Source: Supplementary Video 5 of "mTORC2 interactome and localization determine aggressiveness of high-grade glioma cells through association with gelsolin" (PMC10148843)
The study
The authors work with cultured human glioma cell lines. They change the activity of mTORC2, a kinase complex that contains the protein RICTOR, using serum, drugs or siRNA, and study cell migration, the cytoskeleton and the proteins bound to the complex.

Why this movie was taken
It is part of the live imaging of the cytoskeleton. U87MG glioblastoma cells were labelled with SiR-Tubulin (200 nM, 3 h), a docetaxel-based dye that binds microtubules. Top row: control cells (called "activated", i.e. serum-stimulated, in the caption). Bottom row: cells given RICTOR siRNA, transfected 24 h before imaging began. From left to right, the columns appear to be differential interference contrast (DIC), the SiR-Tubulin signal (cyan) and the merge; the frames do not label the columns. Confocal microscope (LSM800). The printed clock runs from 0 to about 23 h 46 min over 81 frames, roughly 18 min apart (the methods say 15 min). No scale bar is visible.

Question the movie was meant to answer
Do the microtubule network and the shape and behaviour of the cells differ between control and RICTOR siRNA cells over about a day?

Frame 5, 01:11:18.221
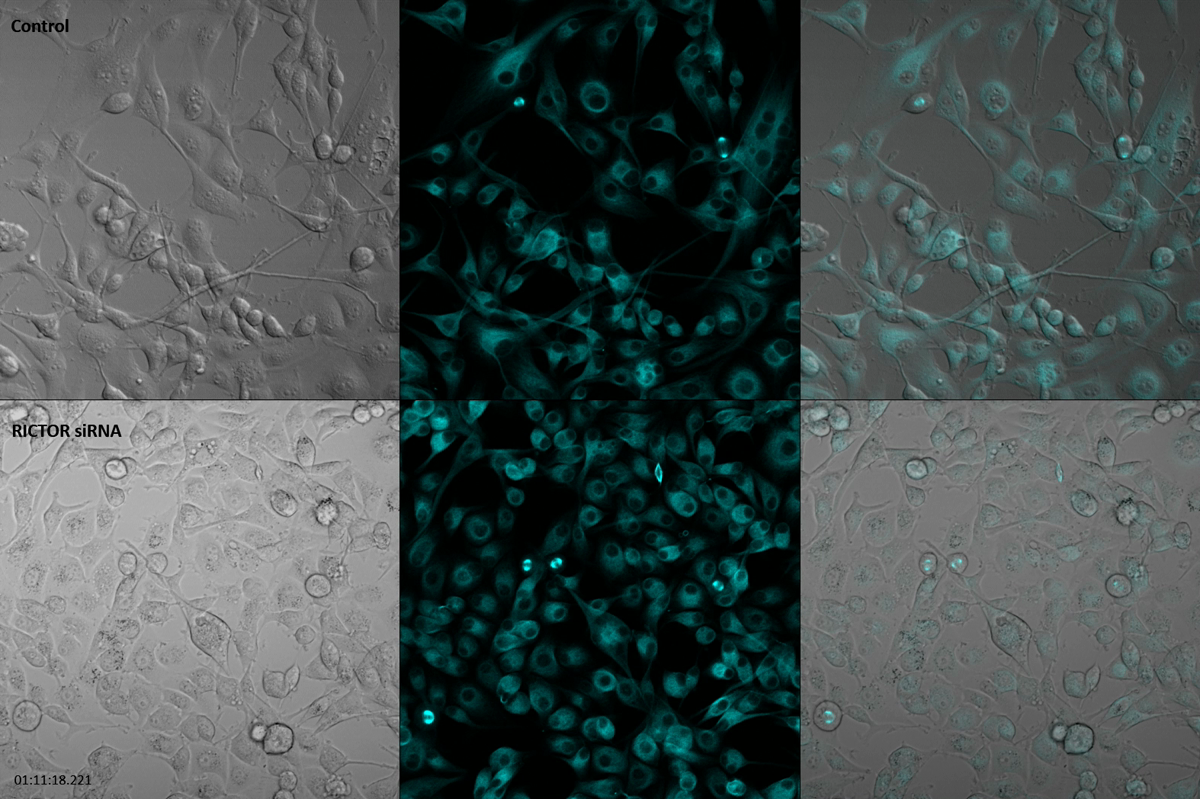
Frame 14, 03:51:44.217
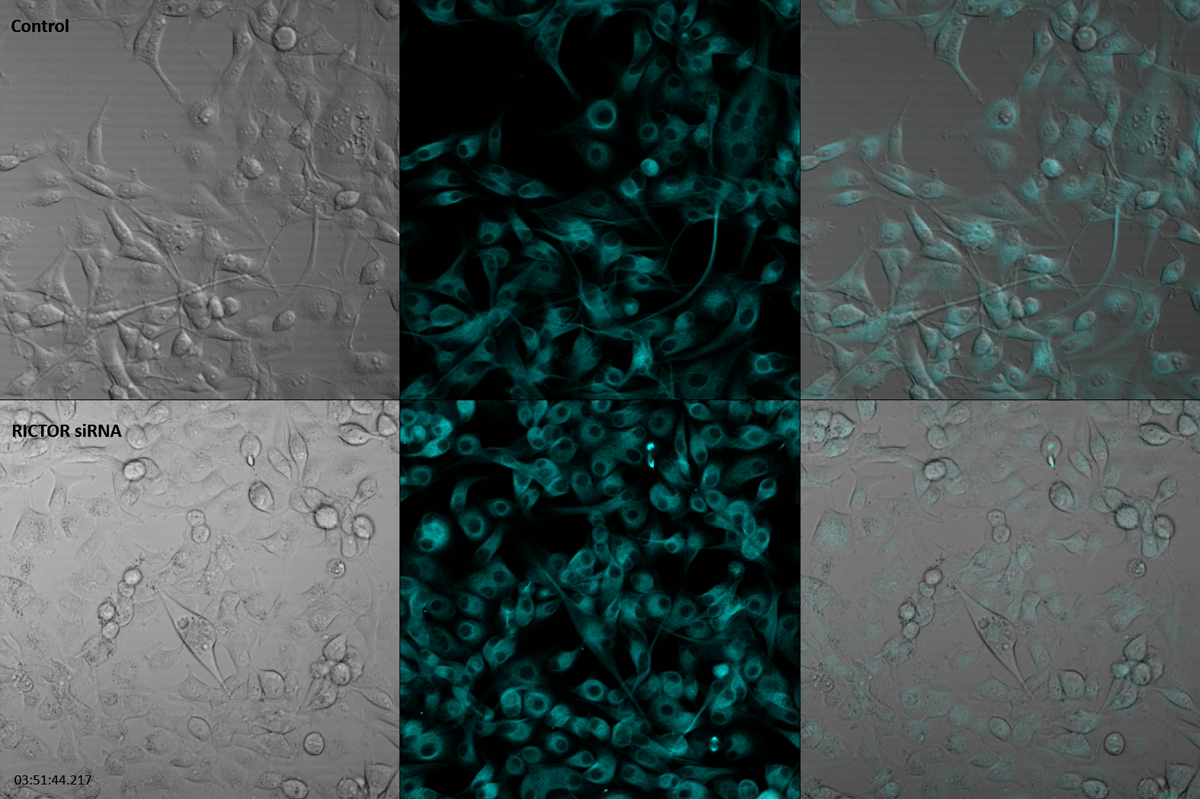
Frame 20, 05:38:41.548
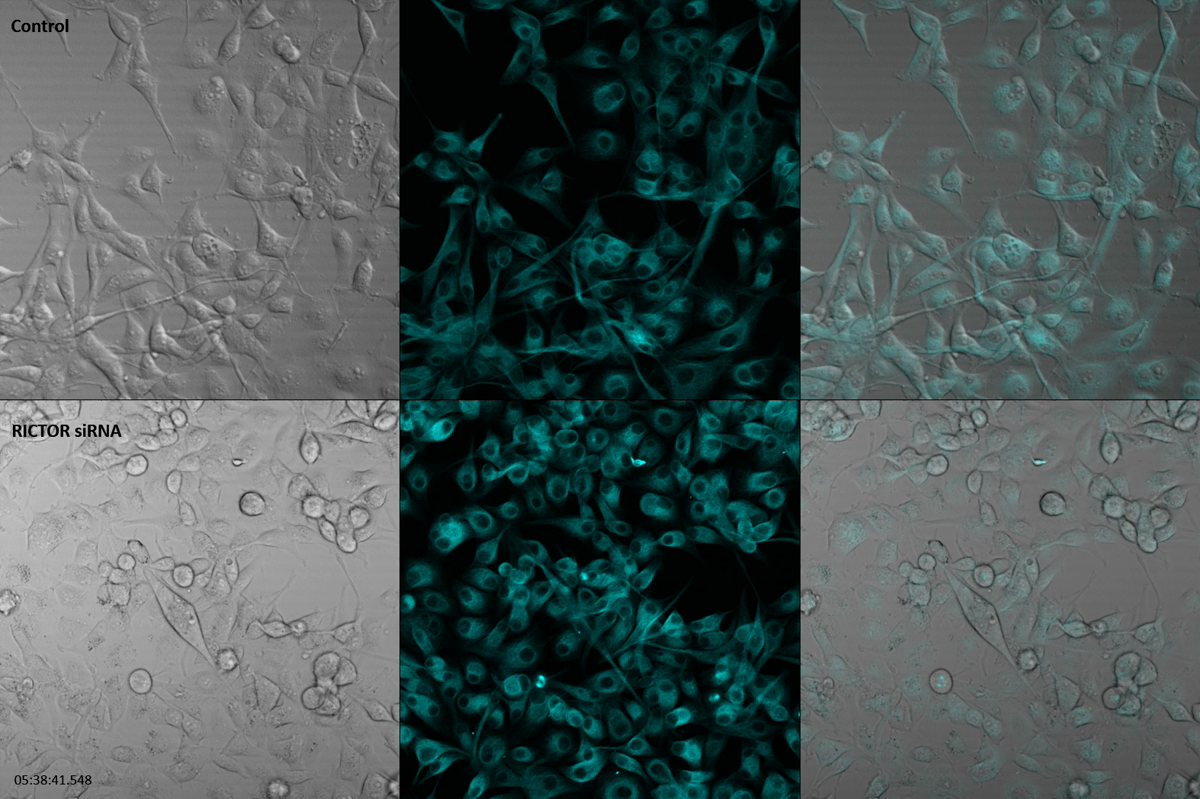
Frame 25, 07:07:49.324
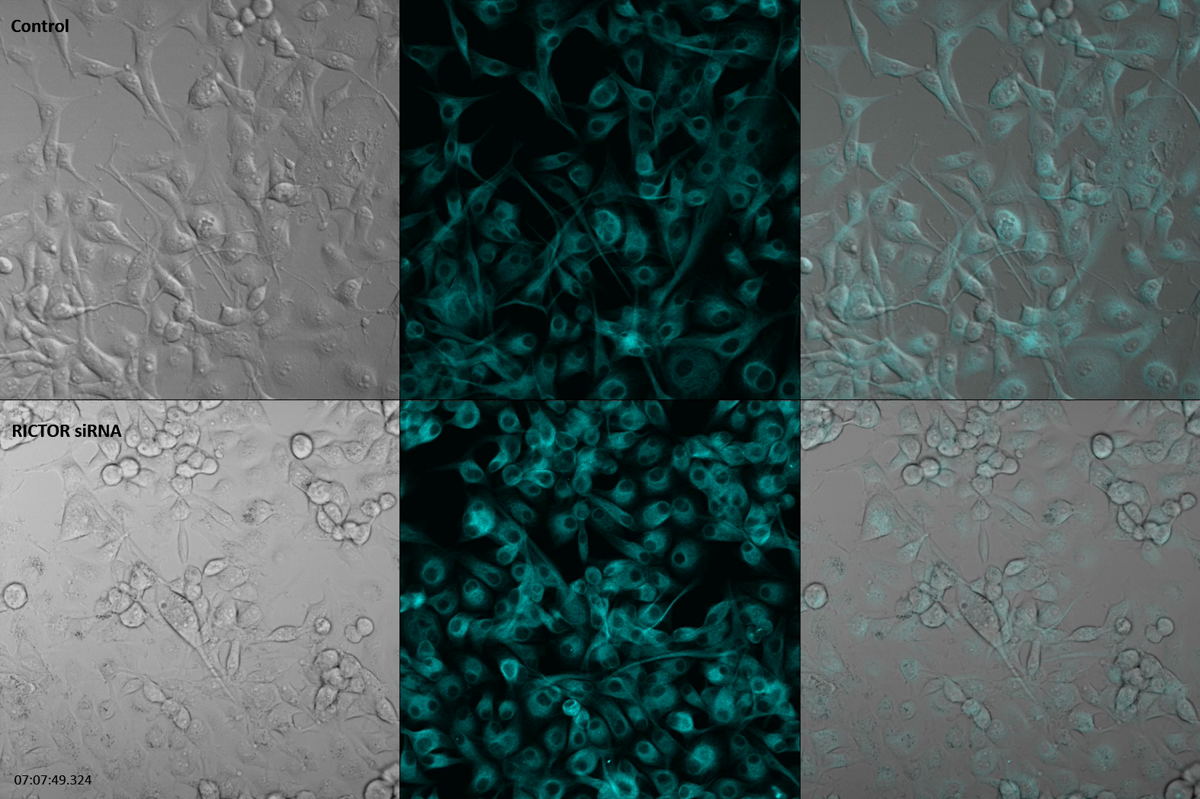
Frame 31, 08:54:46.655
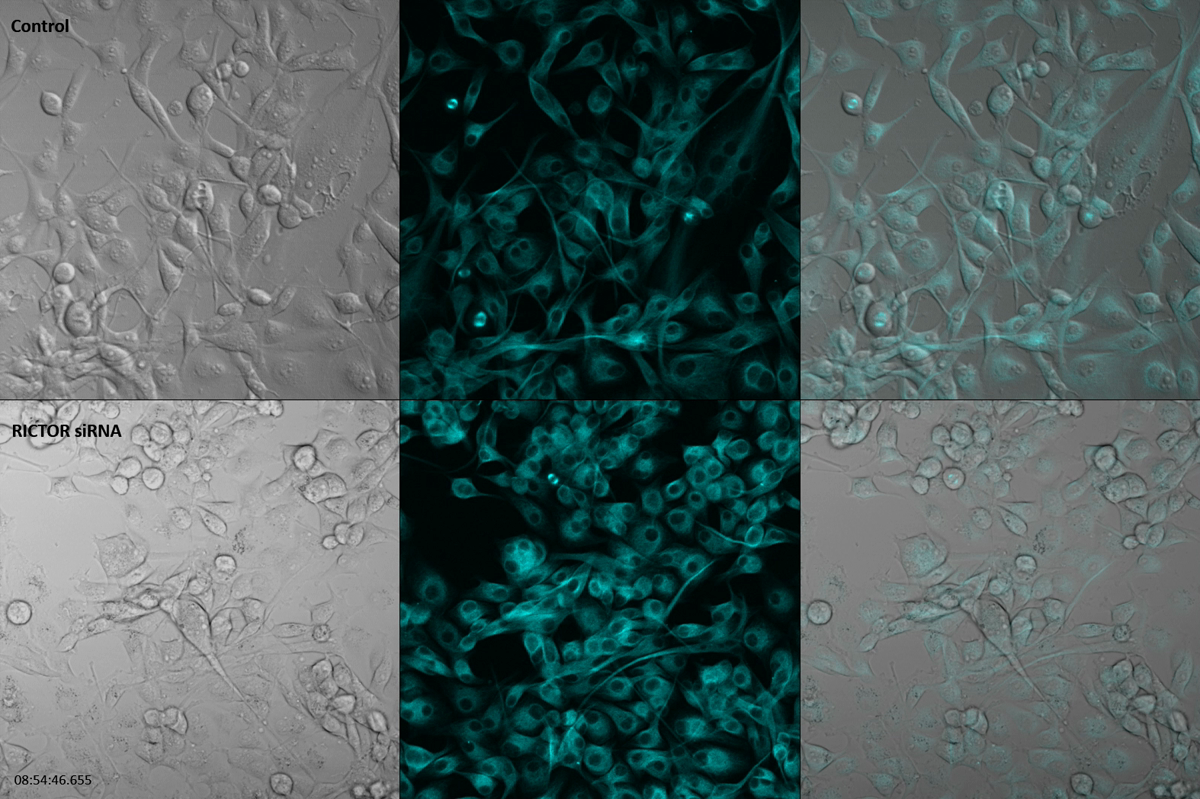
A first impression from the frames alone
One large cell may found and anchor the siRNA cluster, long before the cluster forms. Seen: a large, high-contrast cell stands out in DIC by frames 3-7. It stretches into a spindle by frame 17, and a similar tapered cell occupies nearly the same site through frames 37-60. The raised mass first gathers beside it around frames 19-25. The cell contracts into the mass around 19:18, and afterwards the mass never flattens again. The notes describe the early elongation and the late anchor as separate events. Inference: they may be one long-lived, strongly adherent, non-dividing cell that smaller cells accrete onto, so the cluster would have a single-cell organizer rather than arising at random from crowding. Identity over about 17 h is not proven, because neighbours overlap it and sampling is 18 min. A different spindle cell could have taken the same site.

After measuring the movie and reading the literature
One giant cell persists; founding role unproven
In a RICTOR-siRNA glioma culture one large cell can be followed by eye for about 19 hours without dividing until it is pulled into a growing heap of cells, but one case, with three other heaps starting away from it and a second giant cell joining, cannot show that it founded the heap.

The tests that would prove a founder, many heaps mapped against giant cells and ablation, cannot be run here. What follows is one cell and one heap.

The cell is real and it stays. At the centre-left of the RICTOR siRNA field a granular polygon with vesicles and two long processes is present in frame 1, and can be followed by eye to frame 67, about 19.6 h. It becomes a spindle, then a pear with a long tail, contracts at frame 59, stretches again, and is drawn into the heap at frames 63-67. It is never seen to divide, while neighbours do. Automatic tracking supports the middle, frames 13-58, but is weak in frames 2-8 and 60-61 and fails at the final contraction. Identity is likely, about 90%.

A founding role is not shown. Three of four raised groups begin away from this cell, at upper right, the right edge and the top edge, with no comparable spindle visible at their start. A second, multinucleate giant cell joins the same heap in frames 28-34. The heap stands apart from the first cell around frames 38-42, and partly flattens around frames 47-51 although the cell is still there. It rises for good from frame 61, before the cell is fully drawn in.

Some measurements favour a local role. Small cells touch the cell's upper process from frames 3-5. With centres corrected, raised spots close to the cell make up 13 of 58 in frames 25-42, against 5% of the area; in frames 13-24 they are 7 of 41 or 1 of 28, depending on threshold. The right-edge group fades while this heap lasts, and the top group later contains a large vacuolated cell. The spots repeat in time and include the cell's own edges, so this is a hint only.

'Strongly adherent anchor' is unmeasured. The body drifts up to 70 px, while the tail stays stretched to lower right. Its tubulin stops standing out from about frame 25, which may mean that it lies out of plane or that neighbours are brighter.

Giant cells in a serum culture and under AZD8055 gather no lasting heap, and no second resolvable siRNA field exists. The passages and figures I read do not describe this; Supplementary Fig. 1 could not be displayed. Giant U-87 cells are known (PMC9865596). What remains is one well-followed cell with an untested role.

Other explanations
SINGLE-CELL FOUNDER (about 15%). For: present first, tip contact, hotspot enrichment. Against: 3 of 4 groups start without it, a second giant cell, 1 case, heap partly flattens beside it.
ANCHOR OR TETHER WITHOUT FOUNDING (about 35%, compatible with the best explanation). For: lower-right tail holds; a strand later runs along it to a second hub, f73-81. Against: body drifts up to 70 px. Its adhesion is unmeasured. Tubulin in/ring falls from 3.5 (f1-8) to 2.25, 1.47, then 0.96-1.12 in f25-63 and 1.34 in f64-67. This fits loss from the optical plane or simply brighter, crowded neighbours, so my earlier claim that it rode over other cells is only a possibility.
SEVERAL CELLS IN TURN (about 10%). For: weak tracker in f2-8 and f60-61, overlap near f46-47. Against: continuous outline, granules and tail by eye.
siRNA EFFECT (cannot tell). Raised area, siRNA against control: f1 0.8/1.1%, f11 1.9/1.2, f21 3.8/0.2, f31 1.7/0.6, f41 4.9/1.3, f51 1.3/0.8, f61 1.8/0.5, f71 3.3/0.8, f81 2.0/0.2. Higher in siRNA at 8 of 9 times, but one field each, with different medium, density and DIC contrast.
DRIFT OR SPLICE ARTEFACT (under 3%). No shift over 1.5 px, no frozen frame.

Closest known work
Nearest opened: PMC9865596 (passages). Multinucleated giant cells exist in U-87 cultures, rise after X-rays, and some give small cells that form colonies. Same: giant U-87 cells associated with groups of small cells. Differs: there the small cells are progeny; here neighbours gather or divide alongside and no budding was seen. Left as new: only a 19 h record of one undivided giant cell being drawn into a heap.
PMC9957731 (opened, passages): live imaging of ovarian giant cells forming organoids by endomitosis and by internalising neighbours; different tumour, culture and mechanism.
Abstracts only: PMC6023212 (aggregation in microwells, no founder), PMC5923373 (giant cells stay viable), PMC4394480 (rictor in glioma migration).
Five searches gave no paper on one giant glioma cell seeding a heap.

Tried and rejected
A check hotspot and tubulin values: rejected, centres about 17 px too low and the hotspot circle missed the tip; its apparent lack of early hotspots near the cell does not stand as evidence. Tracker as proof of identity: too weak at the ends. Hotspot proximity as statistics: one cell, repeated peaks, own edges, threshold-dependent. Tubulin as proof that the cell lies above others: neighbours brighten too. siRNA effect from raised area: one field each. Video 3 giant cell as a repeat: its group disperses.

